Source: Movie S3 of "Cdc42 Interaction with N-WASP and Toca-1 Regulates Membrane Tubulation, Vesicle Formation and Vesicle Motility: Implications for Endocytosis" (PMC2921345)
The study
The authors express fluorescently tagged Toca-1 (a protein with an F-BAR membrane-binding domain, a Cdc42 binding site and an SH3 domain) and N-WASP (an activator of actin nucleation) in cultured mammalian cells, and study how these proteins and the small GTPase Cdc42 act on membranes and actin.

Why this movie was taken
To follow Toca-1 and actin together in living cells that also express N-WASP. CHO cells were transfected with mRFP-Toca-1 (red), GFP-actin (green) and HA-tagged N-WASP, which is not fluorescent and so not visible; overlap of red and green appears yellow to orange. The colour assignment is inferred from the tags. Filming began about 24 h after transfection. Single merged panel, live confocal imaging, mRFP and GFP channels recorded one after the other, about 2.3 s between frames, 45 frames; the printed clock runs from 0 to 1 min 41.875 s. Scale bar 10 µm.

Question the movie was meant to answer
Where are the Toca-1 and actin signals relative to each other, and what, if anything, changes in their position, shape or intensity over time?

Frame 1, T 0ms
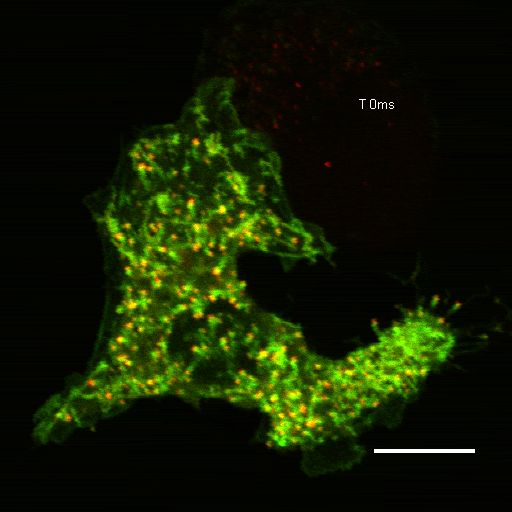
The CHO cell is building actin at many small sites, each apparently organised around a cluster of Toca-1. Known biochemistry suggests how: the F-BAR domain of Toca-1 binds and curves membrane, its other domains bind Cdc42 and the SH3 partner N-WASP, and activated N-WASP switches on the Arp2/3 complex, which nucleates branched actin. If that happens on a vesicle or membrane tubule, the growing network can push it through the cytoplasm as a comet. N-WASP is overexpressed here but unlabelled, so its presence at these sites is inferred.

Toca-1 is concentrated in hundreds of puncta throughout the cell body and its extensions, few of them over the dark, probably nuclear, region. Many puncta carry a brighter patch of actin on one side, some drawn out like a short tail, and at the crowded end of one extension several Toca-1 spots cap actin-containing projections. Actin also forms cortical fibres and thin, Toca-1-poor lamellae. A neighbouring cell with much weaker expression has Toca-1 puncta but little detectable GFP-actin, so it says little about recruitment.

The one-sided arrangement suggests propulsion, but a still frame cannot show it, and sequential channel capture could displace moving spots. The test is whether Toca-1 leads and actin trails.

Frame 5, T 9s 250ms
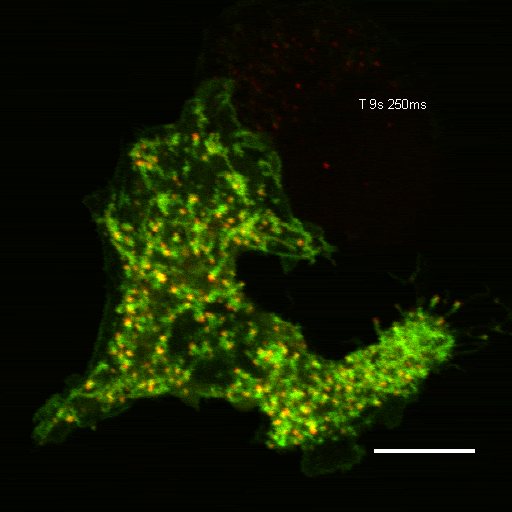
Actin assembly now appears to be driving at least some Toca-1 structures through the cytoplasm. The clearest is a bright Toca-1 punctum near the cell's concave inner edge, which advances steadily away from its actin tail by roughly 0.7-0.8 µm in 9 s, or about 0.08 µm/s. Toca-1 stays at the front, and the tail lengthens slightly while its far end hardly moves. That fits new filaments being added at the Toca-1 surface and older ones left anchored in the cytoplasm, probably through N-WASP and Arp2/3, neither of which is visible. At this speed, the delay between channels would displace the signals by less than 0.2 µm, too little to produce the tail.

A smaller Toca-1 punctum a micrometre or two away runs almost as fast, about 0.07 µm/s, on its own heading and with a thin actin strand behind it, so the large comet is not unique. Many other puncta shift by shorter distances in various directions, keeping their actin patches. The cell outline and the Toca-1-capped projections barely change, so the motion belongs to individual structures, not to whole-cell drift.

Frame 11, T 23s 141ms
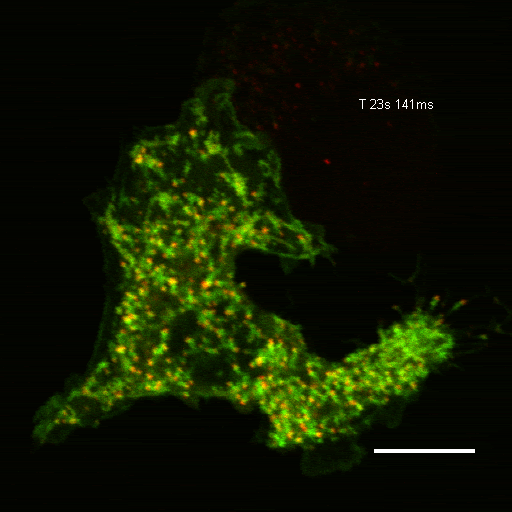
Actin assembly keeps pushing the comet near the concave edge, and its tail now seems to turn over as it moves. The Toca-1 punctum advances in the same direction by another 0.9 µm in 14 s, about 0.07 µm/s and slightly slower than before. Dense actin stays directly behind it, while the older, distal part of the tail becomes thin and broken. Filaments are probably still being nucleated at the Toca-1 membrane while older ones are debranched and severed, although some of the tail could have left the focal plane. The smaller comet beside it covers about 0.8 µm, still trailing its actin strand.

At the crowded extension, one Toca-1-capped projection lengthens outward by about 0.6 µm with actin behind the cap, so the same Toca-1-first order holds there. A projection nearer the concave edge loses its bright Toca-1 cap from view while its actin stalk remains, so the tip has probably tilted out of focus or shed Toca-1, and the projection has not simply retracted.

In the weakly expressing cell, the brightest Toca-1 punctum, without detectable actin, only wobbles back and forth by a few tenths of a micrometre and makes no headway, unlike the comets.

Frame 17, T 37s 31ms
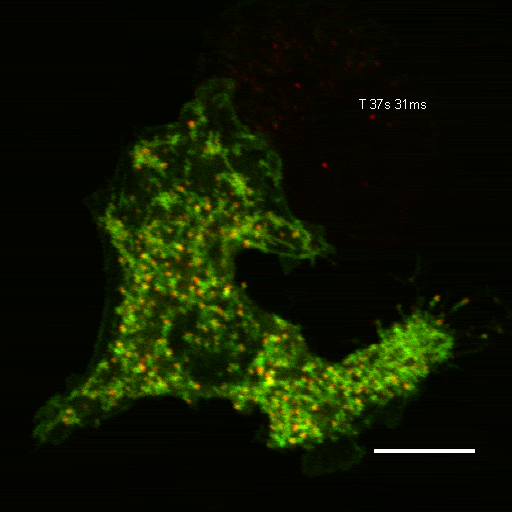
The comet near the concave edge now stops, while actin assembly carries other Toca-1 structures forward. Its Toca-1 head creeps about 0.3 µm in the first 7 s, then gives way to smaller puncta that move off the spot, leaving dense actin with little Toca-1. The head's membrane may have divided, or Toca-1 may have come off it, though crowding makes the fragments hard to trace. A propelling network probably needs its nucleating surface in one piece.

At the margin beneath the dark, probably nuclear, region, another Toca-1 punctum advances about 0.8 µm in 14 s (roughly 0.06 µm/s) into actin-poor cytoplasm, with actin on the side it came from. Beside it, a Toca-1 punctum leads a short actin rod about 0.7 µm out of the cell body into a thin lamella. Both keep the Toca-1-first order, which supports nucleation at the Toca-1 surface. The long projection at the crowded extension gains about 0.4 µm.

In the weakly expressing cell, a Toca-1 punctum without detectable actin appears and, if it is one object, covers about 4 µm in under 5 s, roughly tenfold faster than the comets. It turns through nearly a right angle, so a drifting vesicle or particle is as plausible as a microtubule motor.

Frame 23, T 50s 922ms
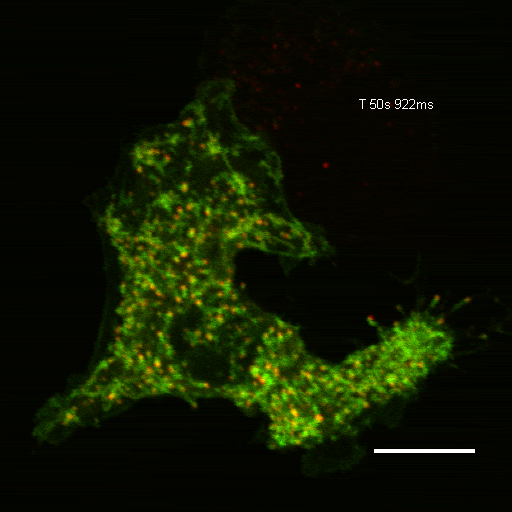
Actin assembly continues to propel the comet along the margin beneath the probable nucleus: its Toca-1 punctum advances about another 0.9 µm in 14 s (roughly 0.07 µm/s), with actin still behind it. Near the concave edge, a further Toca-1 punctum runs a similar distance toward that edge, with a dense actin patch trailing it. Sustained speed and direction favour continuous filament nucleation at the Toca-1 membrane over random jostling. Beneath the nucleus, the Toca-1-tipped actin rod moves on by about 0.7 µm, but inside the existing thin lamella: the lamella's outer tip stays put while its base narrows into a projection, so the rod is reshaping the protrusion more than extending the margin.

Where the first comet stopped, the actin left behind fades to the level of its surroundings within about 15 s of Toca-1 leaving. This fits filaments disassembling once nucleation ends, though movement out of the plane could add to it.

Beside the crowded extension, the projection whose cap had been lost from view shows a Toca-1 tip again, first bent sideways and then swinging, with actin behind it. The stalk was there throughout, so this is probably a moving tip re-entering focus, not a new projection.

In the weakly expressing cell, the fast Toca-1 punctum vanishes within about 2 s while the brightest stays nearly still.

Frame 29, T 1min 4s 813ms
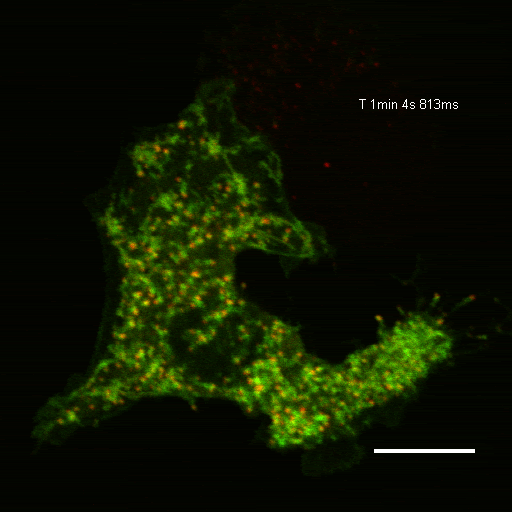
The comet along the margin beneath the probable nucleus runs on and then almost stalls. Its Toca-1 punctum, with actin still behind it, covers about 0.6 µm in the first 9 s at its usual 0.06 µm/s, then barely moves over the last 5 s. Less filament nucleation, or more resistance where the comet meets crowded cytoplasm, could explain this. Elsewhere Toca-1 puncta are still travelling ahead of their actin, so the stall is local and not a general loss of actin assembly. The neighbouring Toca-1-tipped projection gains perhaps 0.2 µm early, then holds its length and its cap, so Toca-1 at a tip does not guarantee net growth.

At the crowded extension, the projection whose tip came back into view keeps pivoting: its Toca-1 tip swings steadily by about 0.9 µm while its actin stalk stays rooted, so its earlier appearance owed more to movement than to growth. A longer neighbour extends about 0.5 µm, cap first.

The weakly expressing cell's brightest Toca-1 punctum barely moves, although its sparse GFP-actin limits the comparison.

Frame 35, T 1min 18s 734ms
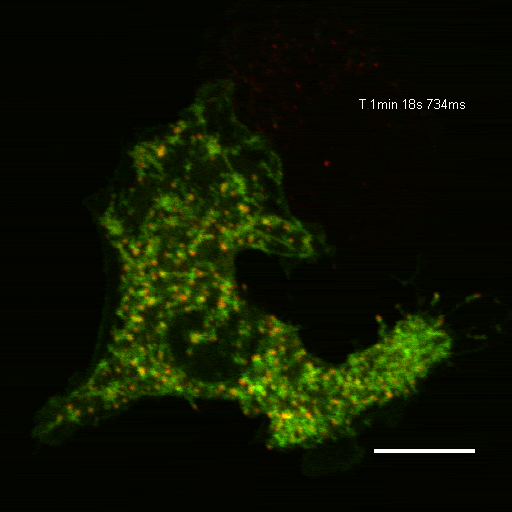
Actin assembly is reorganising locally around Toca-1 without moving the cell. The long projection at the crowded extension continues to grow: its Toca-1 cap moves outward by about 0.5 µm in 14 s (roughly 0.04 µm/s) while an actin stalk remains behind it. That is slower than the fastest comets, perhaps because membrane tension resists the growing filaments. The nearby projection that had been swinging now stays almost still, as does the Toca-1-tipped one beneath the probable nucleus, so capped projections can pause without losing Toca-1.

Over the probable nucleus, the actin patch becomes more compact and keeps its Toca-1, probably through local filament turnover or movement out of focus. In the upper cell body, two neighbouring Toca-1 puncta give way to one brighter focus beside actin, which could be clustering, fusion or simple overlap.

The margin comet can no longer be matched with confidence among its neighbours, so whether it kept slowing is unresolved.

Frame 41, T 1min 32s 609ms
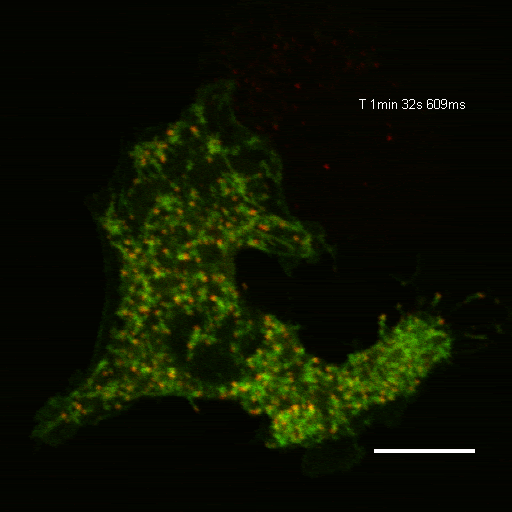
Over the probable nucleus, actin assembly between two Toca-1 sites now pushes them apart. The compact patch opens as one Toca-1 punctum moves off each end, and their separation grows steadily from about 0.5 to 1.9 µm in under 12 s, with a bar of actin filling the gap and a side branch that carries its own Toca-1. Each punctum therefore leads its actin at about 0.05-0.06 µm/s, a speed close to the comets'. This looks like two comets back to back, probably each nucleating filaments behind it. Nearby, a dense actin patch dims while Toca-1 puncta persist around it, consistent with filament turnover, although bleaching or defocus could contribute.

Tip growth is modest. The long projection at the crowded extension gains only about 0.3 µm in 14 s (roughly 0.02 µm/s), with Toca-1 still at its tip and actin behind. That is about half its previous speed, perhaps because of less nucleation or more membrane resistance. The projection beneath the probable nucleus creeps outward by a similar amount, and the pivoting one beside the concave edge shifts its tip sideways by about 0.5 µm.

In the weakly expressing cell, a bright Toca-1 punctum appears within about 2 s without detectable actin. Fast transport, drift or entry into focus is likelier than comet-speed movement.

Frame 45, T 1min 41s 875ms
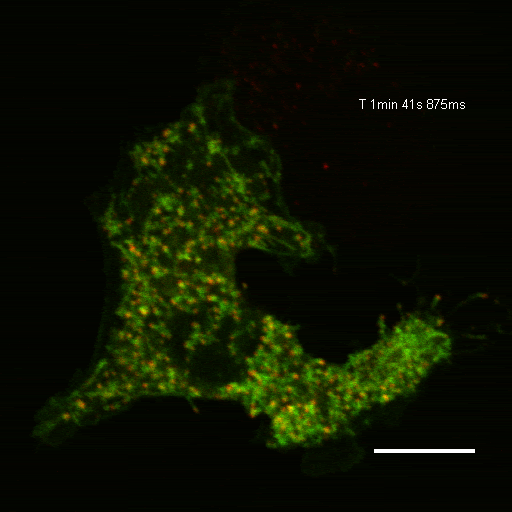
Actin assembly continues around Toca-1, with slow tip growth, reorganising foci and little whole-cell movement. The long projection at the crowded extension advances about another 0.4 µm in 9 s (roughly 0.04 µm/s), its Toca-1 tip still ahead of actin, so its rate has risen again, while the projection beneath the probable nucleus roughly holds its length. Over the probable nucleus, the two Toca-1 ends of the actin array separate only about 0.3 µm further, to 2.2 µm, and then stop as the actin between them thins, perhaps because nucleation there is falling.

In the cytoplasm beside the probable nucleus, an almost stationary Toca-1 focus gains overlapping actin over several seconds, perhaps through local nucleation, although a tail turning along the viewing axis would look similar. Near the nucleus-side margin, a bright Toca-1–actin focus stretches and disperses, probably through disassembly, separation or defocus.

In the weakly expressing cell, the newly arrived Toca-1 punctum jumps about 2 µm and is lost within about 5 s of appearing, while the brightest stays put, so directed transport remains unproven.

Overall, Toca-1 leads and actin trails wherever puncta clearly move, but Toca-1 with actin does not always produce movement. N-WASP's role is still inferred.

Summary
Toca-1 marks small sites, probably membrane, and actin assembles beside many of them. Probably Toca-1, with Cdc42, activates N-WASP and thereby Arp2/3, so branched filaments grow at the Toca-1 surface and push it forward. None of these partners is visible here.

From 0 s, about 400 Toca-1 puncta carry one-sided actin patches. Between 0 and 23 s, a punctum near the concave edge advances with an actin tail at about 0.07-0.08 µm/s, a smaller comet running beside it. It stops at about 30 s; its Toca-1 leaves, and the actin left behind fades by about 51 s. Another comet beneath the probable nucleus runs at about 0.06 µm/s from 23 to 60 s, nearly stalls by 65 s, then cannot be followed. From about 81 to 93 s, two Toca-1 puncta over the probable nucleus move apart with actin between them. At the crowded extension, one Toca-1-tipped projection lengthens unevenly, its tip moving nearly 3 µm in 102 s; others pivot or stay still. The cell stays in place. Both signals dim by about 40%, mostly through bleaching, since a stationary Toca-1 punctum in the neighbouring cell dims by about a third too.

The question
Toca-1 and actin lie next to each other with partial overlap. Where a punctum moves, Toca-1 leads and actin trails, with centres about 0.2-0.3 µm apart in most of the clear comets. This holds for the crowd as well: of the tracked 12 s stretches, roughly a quarter cover at least 0.5 µm, and in over 90% of those Toca-1 is ahead of its actin, against half by chance. The fastest stretches head in all directions. Puncta that hardly move show no such order. The delay between channels could add to the offset but is too short to explain all of it. Positions and shapes change within seconds: puncta run, stop and break up, tails lengthen and thin, and projections extend or swing. Local intensity also changes, but bleaching and focus make this harder to interpret.

The movie answers where the signals lie clearly. Single puncta can rarely be followed for long, so their full histories remain partial. It does not show that Toca-1 or N-WASP causes the movement, since N-WASP is unlabelled and there is no control without it. A companion movie of other CHO cells shows GFP-N-WASP in nearly all Toca-1 puncta, coinciding with Toca-1 much more closely than actin does here, so N-WASP is probably at these sites.

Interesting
When the first comet's Toca-1 leaves, its actin is lost within about 15 s. Toca-1 may be needed to keep nucleation going, or both may respond to the same loss of membrane. This is one clear case, so confidence is moderate. Releasing Toca-1 from membranes acutely while imaging actin would test it.

Toca-1 stays at the tip of a growing, filopodium-like projection throughout, and also on projections that do not grow. In Xenopus neurons, Toca-1 puncta gather just before filopodia form and are often missing from static tips (PMC11006392), so the lasting caps here may reflect overexpression. A Toca-1-bearing vesicle or tubule pushing into the membrane is another possibility. A membrane dye, electron microscopy, and Toca-1 mutants in the F-BAR or SH3 domain would help.

Toca-1 sites with actin can move, stall or separate. Movement may depend on N-WASP activity, network asymmetry or mechanical resistance. Imaging labelled N-WASP and Arp2/3 in three dimensions, with acute Arp2/3 inhibition, would test this.

The weakly expressing neighbour has Toca-1 puncta without detectable actin, and the brightest only wobbles in place for 102 s. Toca-1 may cluster before, or without, actin assembly. Confidence is low because its GFP-actin is so faint. Brief, fast puncta there, which change direction between frames, could be motor-driven or simply drifting. Staining endogenous actin, or depolymerising actin with latrunculin, would test it.

